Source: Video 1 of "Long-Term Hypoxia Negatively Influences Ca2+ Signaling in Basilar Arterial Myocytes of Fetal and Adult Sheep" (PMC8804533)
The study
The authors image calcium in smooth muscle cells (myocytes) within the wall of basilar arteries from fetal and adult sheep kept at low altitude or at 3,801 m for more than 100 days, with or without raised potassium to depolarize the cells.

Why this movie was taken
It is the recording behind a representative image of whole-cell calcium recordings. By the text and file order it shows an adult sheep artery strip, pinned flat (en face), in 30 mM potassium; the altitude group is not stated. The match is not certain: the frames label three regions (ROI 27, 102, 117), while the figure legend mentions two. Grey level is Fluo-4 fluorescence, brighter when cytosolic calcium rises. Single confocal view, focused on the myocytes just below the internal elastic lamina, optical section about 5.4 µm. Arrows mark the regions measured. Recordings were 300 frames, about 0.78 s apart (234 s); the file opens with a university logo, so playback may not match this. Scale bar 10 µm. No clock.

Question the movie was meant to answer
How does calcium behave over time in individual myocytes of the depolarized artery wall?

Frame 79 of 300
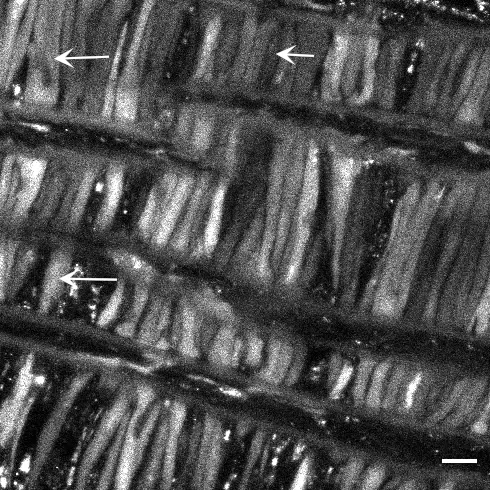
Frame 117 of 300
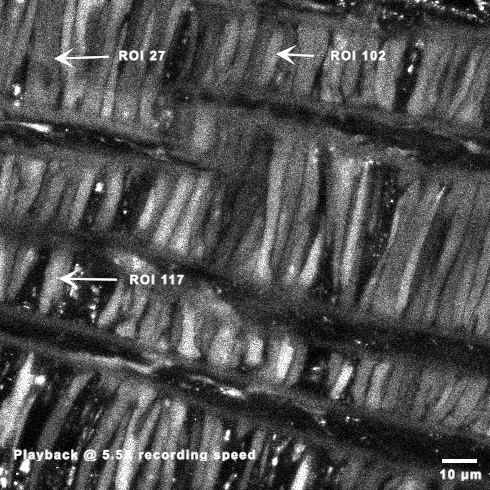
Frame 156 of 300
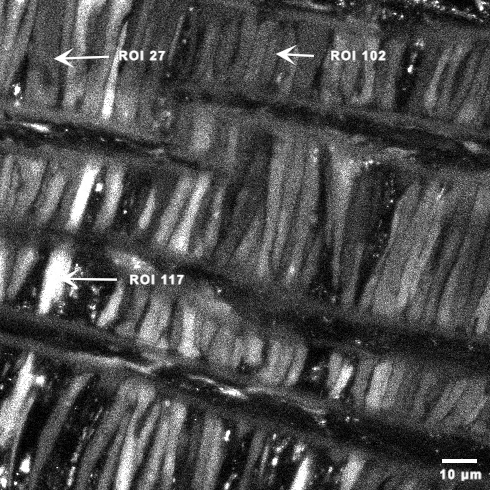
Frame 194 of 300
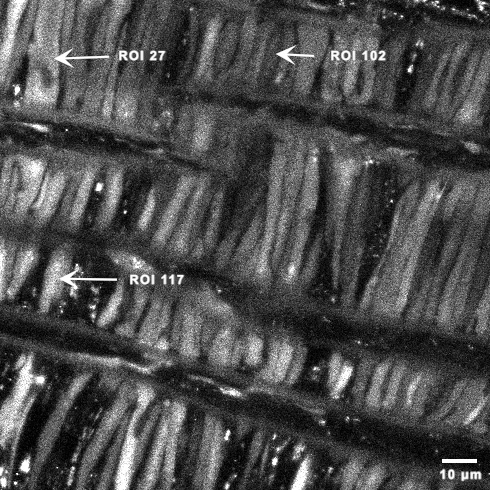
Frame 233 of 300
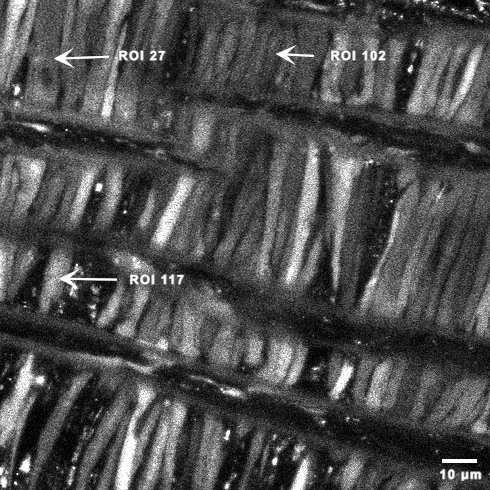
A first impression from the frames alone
A second axial column also appears to repeat an ordered sequence across folds. Seen: the ROI 102-band profile is bright at 79 and fading by 86, the patch is clear around 86-103, and the central myocyte is strong at 94-103. Later the upper profile peaks near 206, the patch at about 214-223 and the central cell at about 223-233, when the upper one is dim. Inference: the match in place and order supports lengthwise propagation, or one cell cut by folds. The first pass is weaker evidence because all three may already have been active when tissue appeared. The patch may also collect out-of-focus light from either neighbour.

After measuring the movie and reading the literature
Apparent calcium sequence mixes two neighbouring muscle cells
What looked like a calcium signal passing down one column of artery muscle across tissue folds is better read as two side-by-side cells, each partly hidden by folds, that happened to brighten about eight seconds apart once.

What cannot be tested comes first: without a z-stack or membrane label, nobody can prove from this movie which profiles belong to one cell. A stricter sideways-shift test also gave only mixed help: 3 of 10 usable control lines were ordered, two of them right beside the reader's line. My earlier count of 8 of 15 was wrong.

The brightenings are real. The movie holds 156 distinct images, about 0.78 s each. In the late pass the upper myocyte peaks at file frame 204, the patch at 224 and the central myocyte at 226. But the order is found in one of the two claimed passes. In the first, the upper cell is only seen fading, the patch is nearly flat and the central cell is already bright. The central cell also peaks at frame 170 without the upper one. Even in the late pass, the patch is not shown to start before the central cell.

Geometry is the strongest evidence. Myocytes here slant down-left. Following the upper cell's own slant across the fold leads to a fainter patch just left of the one described. That left patch follows the upper cell (detrended r 0.92); the described patch does not (0.35), and upper and central are almost unrelated (0.16). The two patches are sharp neighbours: each brightens in its own event while the other barely changes. Correlation maps show two parallel stripes. I therefore infer two cells partly hidden by folds, with the reader's line stepping from one to the other.

The second cell is less certain. The described patch follows the central cell (0.68), but it follows a distant long cell equally well (0.69), and shares only two of the central cell's three peaks. Blurred light from tissue around it may contribute. None of this restores the proposed column. A long cell far to the right also trails the upper cell by the same delay more closely than the central cell does (0.92 against 0.74).

The source paper says correlated events were mainly within individual cells and that, on depolarization, oscillations do not pass between cells. Its Fig 6A shows correlated regions beyond a fold. Known intercellular spread in mesenteric artery is much faster.

One lead remains: the left patch lags the upper cell by about 0.7-1.0 s at onset and 2.3 s overall, perhaps a slow wave inside one cell. It rests on one complete event in a saturated cell, and other fold crossings show lags of both signs. Travelling waves inside arteriolar myocytes are already known.

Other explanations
1. Lengthwise propagation upper -> patch -> central. For: peak order once; only 6% of 864 band pairs reach its lagged r of 0.74. Against: patch not shown to rise before central, central fires without upper at 170, first pass has no upper onset, geometry. About 5%.
2. One cell containing all three. Against: detrended r 0.16 between its ends. About 2%.
3. Described patch partly blurred light. For: the rim below tracks it at 0.91 and the dark fold at 0.64 after detrending. Against: its event is sharply bounded (22-27 grey levels at x 195-205, 4 at 190, 1 at 215), so light scattered from far cells is unlikely. Contribution about 30%; compatible with the best explanation. The left patch is as sharp.
4. Sideways spread A -> B or a wider drive. For: field mean rises 75.9 to 80.6 (frames 189-213) and several cells peak at 204-226. Against: neighbours c_right1 and c_right3 do not join in. About 8%.
5. Duplicate-frame or drift artefact. Against: duplicates are exact and global; noise correlation of successive images is 0.02. Movie was registered by the authors; I did not track residual drift.

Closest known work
PMC8804533 (source, opened): nearest. Same movie; same general conclusion that oscillations are cell-by-cell. Differs: no fold-by-fold matching or lag reported in the passages read.
PMC2638024 (opened, passages): travelling waves and more synchronous oscillations in myocytes of intact rat retinal arterioles. Same kind of event within cells; other vessel, no folds.
PMC6169741 (opened, passages): intercellular waves at about 2.6-3 mm/s in rat mesenteric artery with TEA + BayK 8644, stopped by 18beta-GA; also 158 µm/s spread for one KCl pulse. Far faster than a 7-9 s gap between touching cells; other conditions.
PMC10253939 (opened, passages): same group's workflow paper; several ROIs arise in one elongated cell.
PMC4978975: abstract opening only.
Left as new: at most a 1-3 sample lag between parts of a probable single cell.

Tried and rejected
Correction of my first draft: it said 8 of 15 shifted lines were ordered. The right count in a check is 7 of 15, which includes the reader's own line (+3 px) and one beside it (-9 px), plus lines with window-edge or weak peaks. Rerun with 43 offsets: 40 controls at 12 px or more, 6 ordered; 10 usable, 3 ordered. So order alone is not common enough to refute the idea; I no longer say the reader's refutation condition was fully met.
Also tried: 12-region correlations, raw and detrended; correlation maps; kymographs; half-rise at three thresholds with noise resampling; regression of the patches and rim on upper and central (completed in a check: left patch R2 0.85 from upper; patch 0.66 from central but 0.36 from trend alone); fold-shift tests in Videos 1 and 2; along-cell lags in 4 Video 3 cells (1-4 samples). Rejected: single column, repeated sequence, duplicate-frame artefact. Cannot be run here: z-stack, deconvolution, coupling block.

